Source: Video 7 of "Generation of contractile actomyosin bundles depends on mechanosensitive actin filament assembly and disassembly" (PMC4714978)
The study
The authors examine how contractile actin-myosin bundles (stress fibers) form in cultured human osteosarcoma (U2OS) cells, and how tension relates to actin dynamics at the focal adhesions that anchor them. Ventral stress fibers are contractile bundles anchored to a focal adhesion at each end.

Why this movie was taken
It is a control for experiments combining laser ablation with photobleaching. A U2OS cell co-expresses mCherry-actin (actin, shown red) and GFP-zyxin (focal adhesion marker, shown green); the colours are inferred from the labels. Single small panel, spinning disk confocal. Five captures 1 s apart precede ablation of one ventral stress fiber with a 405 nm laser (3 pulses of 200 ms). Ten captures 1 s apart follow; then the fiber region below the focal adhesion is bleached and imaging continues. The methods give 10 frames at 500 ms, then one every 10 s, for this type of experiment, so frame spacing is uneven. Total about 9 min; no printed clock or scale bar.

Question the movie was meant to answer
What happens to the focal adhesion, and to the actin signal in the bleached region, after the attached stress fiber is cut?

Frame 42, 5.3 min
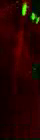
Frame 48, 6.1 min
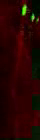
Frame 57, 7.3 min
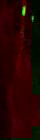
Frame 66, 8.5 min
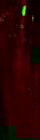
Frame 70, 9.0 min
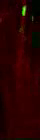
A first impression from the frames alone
The older actin of the cut fiber moves away from its anchor in a delayed, step-like shift, opposite to recoil. Seen: after bleaching, weak actin returns along the whole stretch while the older bundle stays in place. From about 6.3 min the bundle and its branch move away from the plaque by most of a plaque length, then nearly stop, with actin still continuous up to the plaque. Known: filament growth at adhesions can push older fiber actin outward, and tension is proposed to restrain this growth in U2OS cells. Inference: losing tension permits growth at the anchor. The lag and abrupt start fit steady polymerisation less well. Growth may first have to overcome side attachments that then give way, or a surviving far connection may pull the stump. Uneven frame spacing limits any rate estimate.

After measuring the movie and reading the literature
Cut stress fiber's old actin drifts from anchor
In the one laser-hit actin bundle filmed, older actin appears to stay put and then slide away from its adhesion by about one adhesion length, but uncut fibers in both comparison movies also show late inward movement, no recoil was seen, and heavy video compression makes the step unreliable.

Tension is thought to hold back filament growth where a ventral stress fiber meets its focal adhesion. In this one laser-hit fiber, the first reader saw older actin stay still, then shift from its anchor in a late step.

The evidence against comes first. A narrow template falsely reported 8-15 px in 8 of 10 early frames when nothing moved, and a no-motion null with the real late background fooled the wide registration. Uncut fibers in both comparison movies also move inward late: 2 of 2 lines in Video 1 and 1 of 3 clearly in Video 2. The first reader named an equal shift in uncut fibers as a refuter; sizes cannot be compared without a scale, but the cut cannot be credited here.

Displacement nevertheless looks real. Wide registration grows from about 0 at frame 45 to 14.7 px, roughly one plaque length. Three references agree on 13 px late, and 15 of 16 clean fading nulls stayed within 2 px, with one at -7. The slanted ridge moved right in 9 of 9 rows, as translation predicts, though sideways sway would also do this. The plaque moved about 1.5 px. The uppermost bundle gave no clear shift.

The step is weak: motion is progressive and its sharpest cues lie on compression blocks. The lag is open. Simulated steady motion matched less well than delayed onset with one codec, against my first explanation, while another codec hid motion in most runs. A recovery plot in the paper shows wider point spacing after about 2 min that Methods omit, so frame number is not time.

Loss of tension is assumed. The stump edge is fixed from frame 7, but injected recoil was seen only from 2 px in one codec and not reliably in the other. The paper's example cut widens visibly. Recoil may have been earlier or small, or the fiber may have been only partly cut; a faint strand spans the hit zone before motion.

The paper plots outward movement in ablated fibers, about 0.25 um/min against 0.02 in uncut ones, with straight lines from time zero. The Video 7 legend mentions only a stable adhesion and signal recovery. I read the main event as that elongation, or centripetal flow with refilling at the anchor. Push versus pull is untested. What remains new is at most a quiet phase in one fiber. Raw time-stamped data, more cut fibers and two bleach marks are needed.

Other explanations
1. Uneven fading only (about 0.15). For: strong contrast loss, abrupt background rise at frames 40-45, false template shifts in early frames, 12 px from a null with late background. Against: 15 of 16 clean nulls within 2 px and none near +13; ridge shift in 9 of 9 rows.
2. Pull by the surrounding network or a re-formed far strand (about 0.35 as main driver). For: faint strand across the hit zone to about row 95 before motion; branch moves too; uncut fibers move inward; upper bundle may move less, as stretch would give. Against: the strand later shifts left and loses register with the stump.
3. Stick-release after side attachments yield (about 0.08). For: quiet phase, then onset, better matched by delayed-onset simulations. Against: no clear stop, step cues on block edges, attachments not visible.
4. Fiber only bleached or partly cut (about 0.3, compatible with 2). For: fixed stump edge, against visible widening from 4.3 to 5.9 um in Figure 3 supplement 1A. Against: authors state retraction was followed; the test misses recoil under 2 px or before frame 7, and a block edge lies at row 80.
5. Edge retraction, focus or drift as sole cause (about 0.1). For: plaque dims and moves 1.5 px, side adhesion shrinks. Against: bundle shift is far larger; lower window does not follow.
6. Codec and spacing create the lag (about 0.5 for the lag). For: block edges, mpeg4 runs hide motion. Against: libx264 steady runs show motion gradually; a 10 s or 20 s interval still leaves about 16 slow frames quiet.

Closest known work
Nearest, opened: PMC4714978 (source). Same cells, cut and bleach, same outward direction; differs in movement from the start. Left as new: only a possible quiet phase in one fiber. PMC3312244 (review, opened passages): dorsal stress fibers elongate from adhesions toward the cell center; no cut or delay in the passages read. PMC5477492 (opened passages): stress-fiber flow reverses after local RhoA activation ends, and cutting drives contraction over seconds; different perturbation, opposite direction. PMC4559901 (opened passages): retraction after cutting; opposite direction. PMC8610420 (search abstract only, not opened): treadmilling stress fibers in Drosophila, uncut. Nothing on a delayed outward shift of a cut fiber appeared in 9 searches of open titles and abstracts.

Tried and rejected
Row 32-to-48 jump as motion: one codec block. Wide registration alone, and narrow template alone: each fooled by a no-motion case. Axis centroid: flat at 48-52 because background rises, so it does not show the shift. Left background as drift reference: poor fit. My earlier view that the codec alone makes the lag: weakened by a check. My earlier 0.1 px recoil limit: replaced by about 2 px after injecting known recoil. Whole-field Video 2 shift (0.8-1.7 px) as proof of no movement: replaced by fiber lines, one of which moves 18 px. Rate in um/min: no scale, uncertain spacing. Tests that could not be run: a second cut fiber, two bleach marks, raw time stamps.

